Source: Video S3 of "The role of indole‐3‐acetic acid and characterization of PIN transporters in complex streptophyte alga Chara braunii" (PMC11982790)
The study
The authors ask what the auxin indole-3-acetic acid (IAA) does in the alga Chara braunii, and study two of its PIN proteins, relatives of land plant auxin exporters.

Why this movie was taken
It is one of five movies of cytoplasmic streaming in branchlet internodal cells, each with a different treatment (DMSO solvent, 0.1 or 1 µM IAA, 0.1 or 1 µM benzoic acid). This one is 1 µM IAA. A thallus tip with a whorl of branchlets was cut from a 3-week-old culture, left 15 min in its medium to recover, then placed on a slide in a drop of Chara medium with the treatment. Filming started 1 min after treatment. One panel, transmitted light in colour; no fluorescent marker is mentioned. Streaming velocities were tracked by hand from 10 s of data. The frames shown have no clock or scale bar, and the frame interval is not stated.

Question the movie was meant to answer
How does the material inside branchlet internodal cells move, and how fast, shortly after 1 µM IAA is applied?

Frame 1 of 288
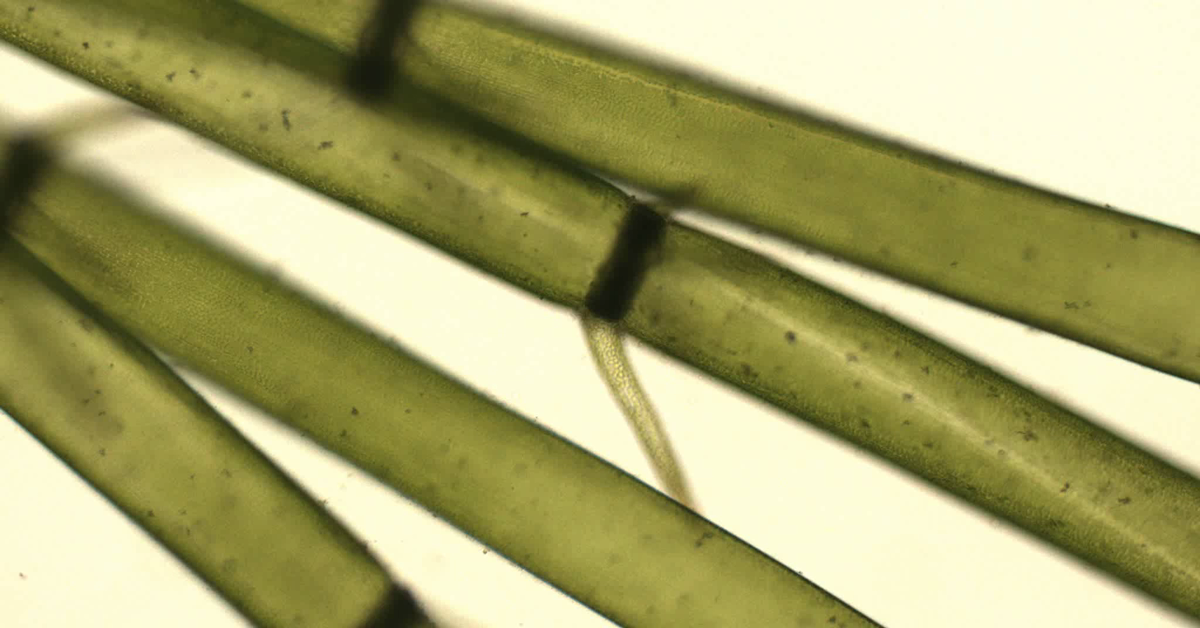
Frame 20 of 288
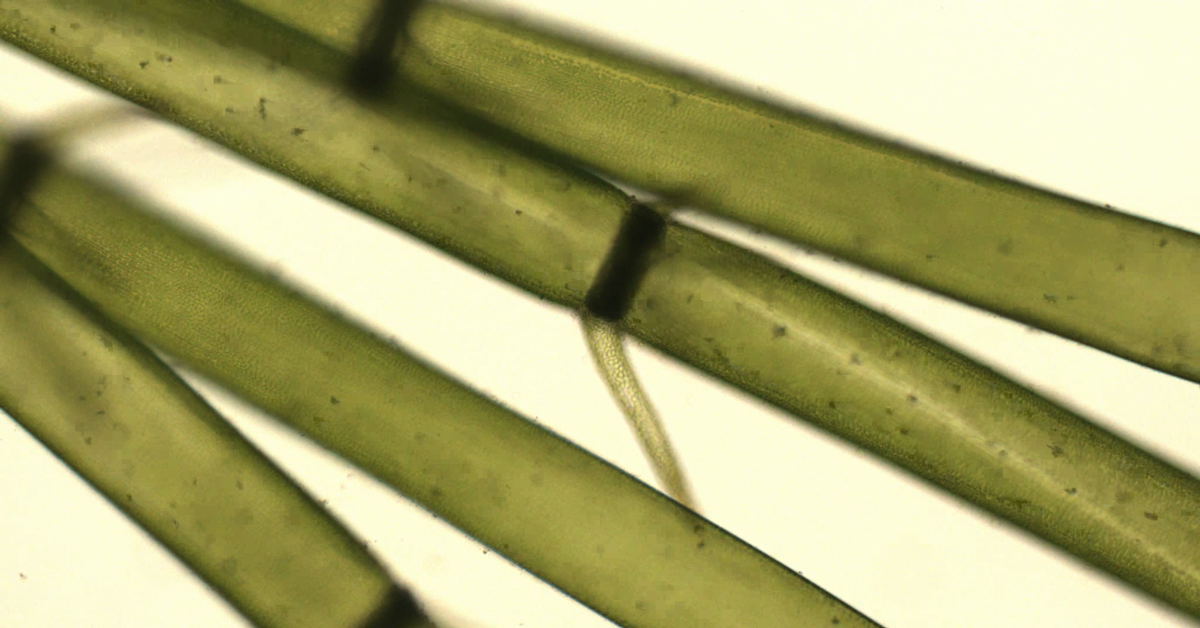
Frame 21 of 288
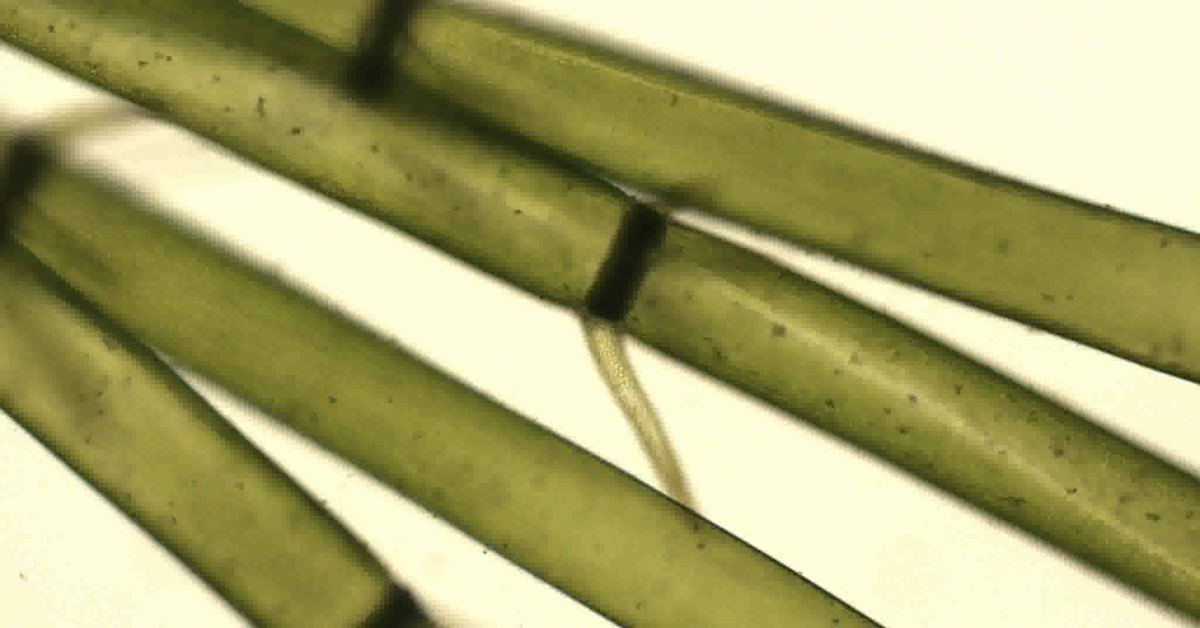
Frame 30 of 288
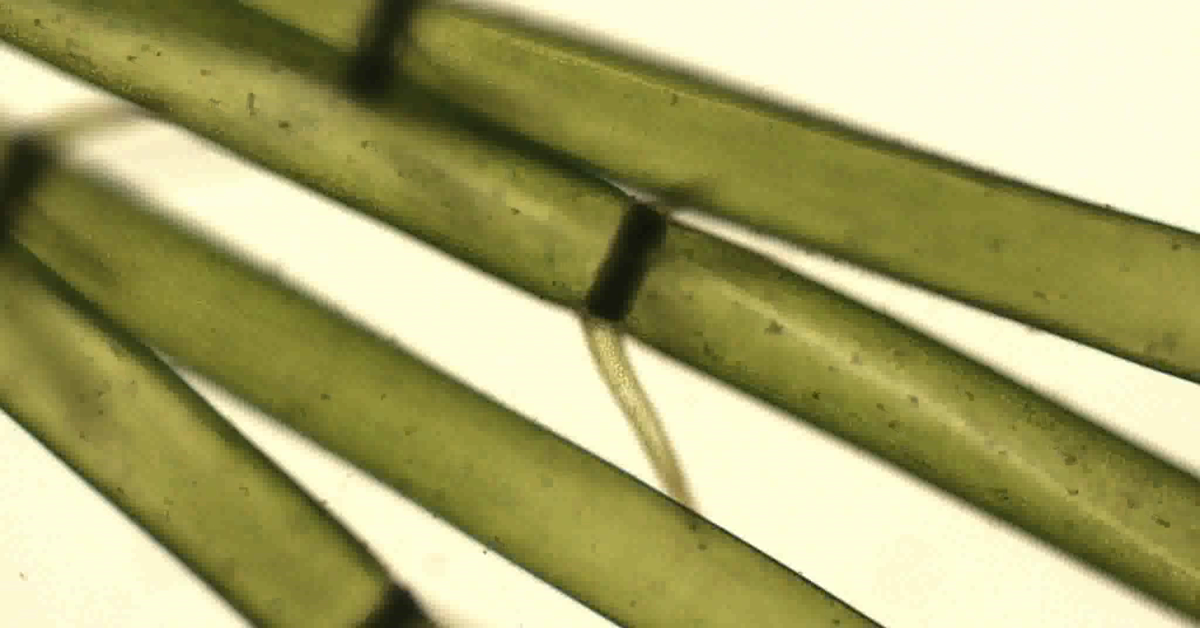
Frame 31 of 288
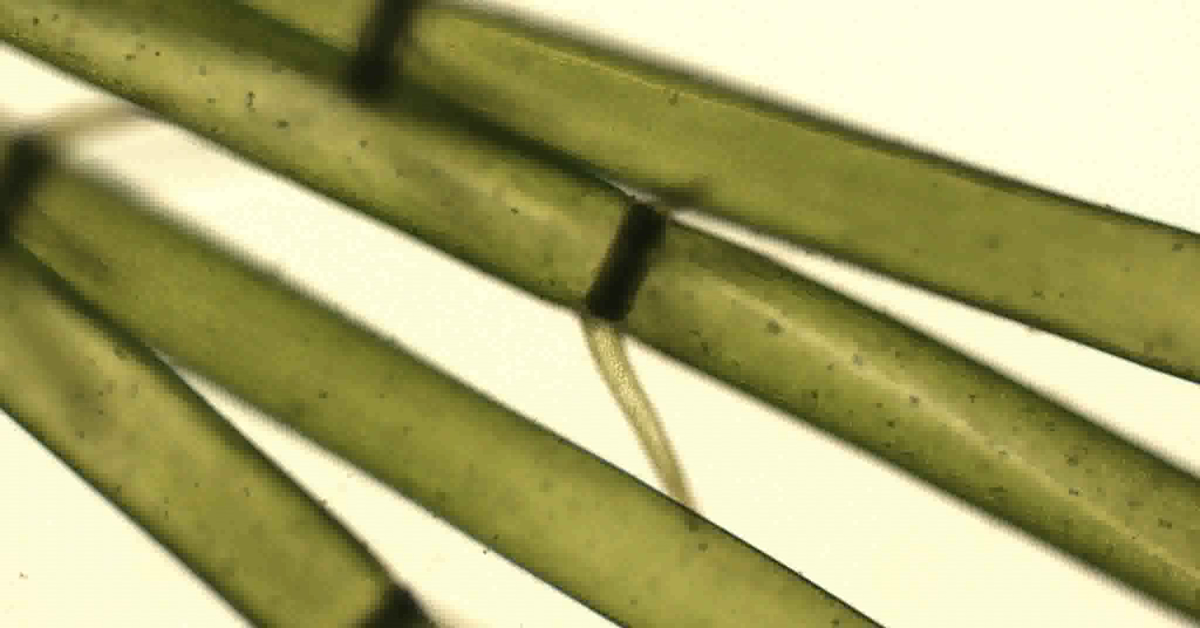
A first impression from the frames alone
An inclusion creeping along the neutral line slows smoothly and parks where the line ends, while its neighbours creep the opposite way. Seen: the head inclusion creeps toward the node, and its remaining distance to the final site falls by roughly half or more in each successive fifty frames (by-eye estimate). It then holds its place from about frame 165 to the end. It parks close to where the pale stripe fades out before the end wall. The next two inclusions on the line creep away from the node throughout, so the strip is extending rather than simply still. Late in the movie, inclusions rounding the cell end pass close by without displacing it. Inference: gradual slowing is what approach to a hydrodynamic stagnation point at the end turn would give, whereas sticking would usually be abrupt. The long rest with no sideways escape argues for capture or for a different depth, for example on the tonoplast or in cortical gel. It may begin as drift and end as anchoring. Such a site could retain organelles or large inclusions near the node.

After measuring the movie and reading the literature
Inclusion slows and settles beside the cytoplasmic U-turn
In one Chara cell, one dark particle lying between two opposite streams of cytoplasm slowed smoothly, settled near the cell end and appeared to keep turning, which fits passive motion in the swirling flow better than rigid sticking, although a loose tether is not excluded.

Untested first: this one-plane bright-field film cannot show depth, attachment, actin or what the inclusion is, so the cause of the rest is inferred.

Chara cells drive two opposite streams of cytoplasm separated by a pale neutral line; the streams join in a U-turn at the cell end. In one cell, one dark inclusion beside the line moved 63 px toward the node, with 52%, 21% and 3% of the way left after 50, 100 and 150 frames, then stayed within 0.4 px (SD) along the cell. Both neighbours crept the other way. There is no stage drift, and sharp frames show the same motion. The slowing is smooth but not a plain exponential.

Two things change the reading. The inclusion drifts sideways, out of the edge of the node-going stream. Its speed follows its sideways position with a slope of -0.079 per px, against -0.065 to -0.084 from other particles, and a separate tracer at similar position moves at a similar speed. Its outline also turns clockwise by about 445 degrees, mean 1.7 degrees/frame against 1.85-2.4 expected from shear. With the nested U-turns, this fits passive motion near a swirl centre better than a stretching stagnation point or rigid anchoring.

Several measurements go against this. Position, distance and time vary together in one track. The fitted zero-speed line lies 3-6 px from where it rests, and the fits underpredict its early speed. Few segments enter those fits, and the nearest fit extended to the third inclusion gives the wrong direction. The turning is uneven; a large step coincides with a change of outline and contrast, and it was robust in 1 of 3 inclusions. A swirl centre should not attract particles. A smaller inclusion nearby also rested, but a tracer entering at similar position passed by, slowing only from about -0.8 to -0.5 px/frame. A loose tether remains possible.

In the other movies, 1 of 4 (DMSO) has one blurred inclusion that slows to rest, away from the end; in S5 and S2 inclusions slow at the turn and leave. The S4 scan is incomplete. So capture at the end turn is not shown to be general, and auxin is not shown to matter.

The paper gives pooled speeds only. Anchored and rotating chloroplasts at the neutral line are known (PMC12086157), as is the shear (PMC4590424). What is left is one measured case.

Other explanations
1. Drift, then loose tethering in slow cytoplasm or cortical gel (about 25%). For: residual motion of only 0.4-0.75 px for 120 frames; turning fades late; resting place is offset from the fitted zero line. Against: apparent turning after it stopped, though a one-point tether could allow that.
2. Active rotation by an actin ring on a chloroplast-like body (about 8%). For: known in Chara (PMC12086157). Against: sense and mean rate already fit shear; identity unknown.
3. Stretching stagnation point with exponential approach, as first proposed (about 3%). Against: plain exponential leaves systematic residuals; no sideways escape.
4. Rigid wall anchoring (about 3%). Against: smooth slowing, apparent turning.
5. Codec or tracking artefact (about 1% for the motion; higher for the turning angle, since the blob is only a few px wide). Against: seen in sharp frames.
An IAA effect cannot be judged from one movie; slow-zone behaviour also occurs in DMSO.

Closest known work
Nearest opened: PMC12086157 (passages), Chara internodes. Same: bodies held at the neutral line, rotating chloroplasts, slow flow there favouring contact with the cortex, U-shaped flow across it. Differs: rotation is put down to actin rings; the passages read give no track of an inclusion slowing to rest at the end turn.
PMC4590424 (opened, passages): review; opposite bands, neutral lines, vacuolar shear and secondary circulation. Same: explains shear and zero speed. Differs: no stopping at the end turn in the passages read.
PMC12750483 (opened): C. braunii methods, nothing relevant found. PMC4690613 (not opened, abstract only): velocity gradient in Nitella.
Left as new: one measured slow-down and rest beside the end turn, with apparent turning near the shear rate.

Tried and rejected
Plain exponential and linear-then-stop fits. Rotation of the middle inclusion (depends on threshold) and of the third after about frame 120. Row lag-correlation gave spurious values at the search limits; linked tracks used instead. Whole-frame parking scan gave many hits from static marks and did not finish S4. An S2 candidate near (1137,357) was a static edge feature; the real particle moved on.

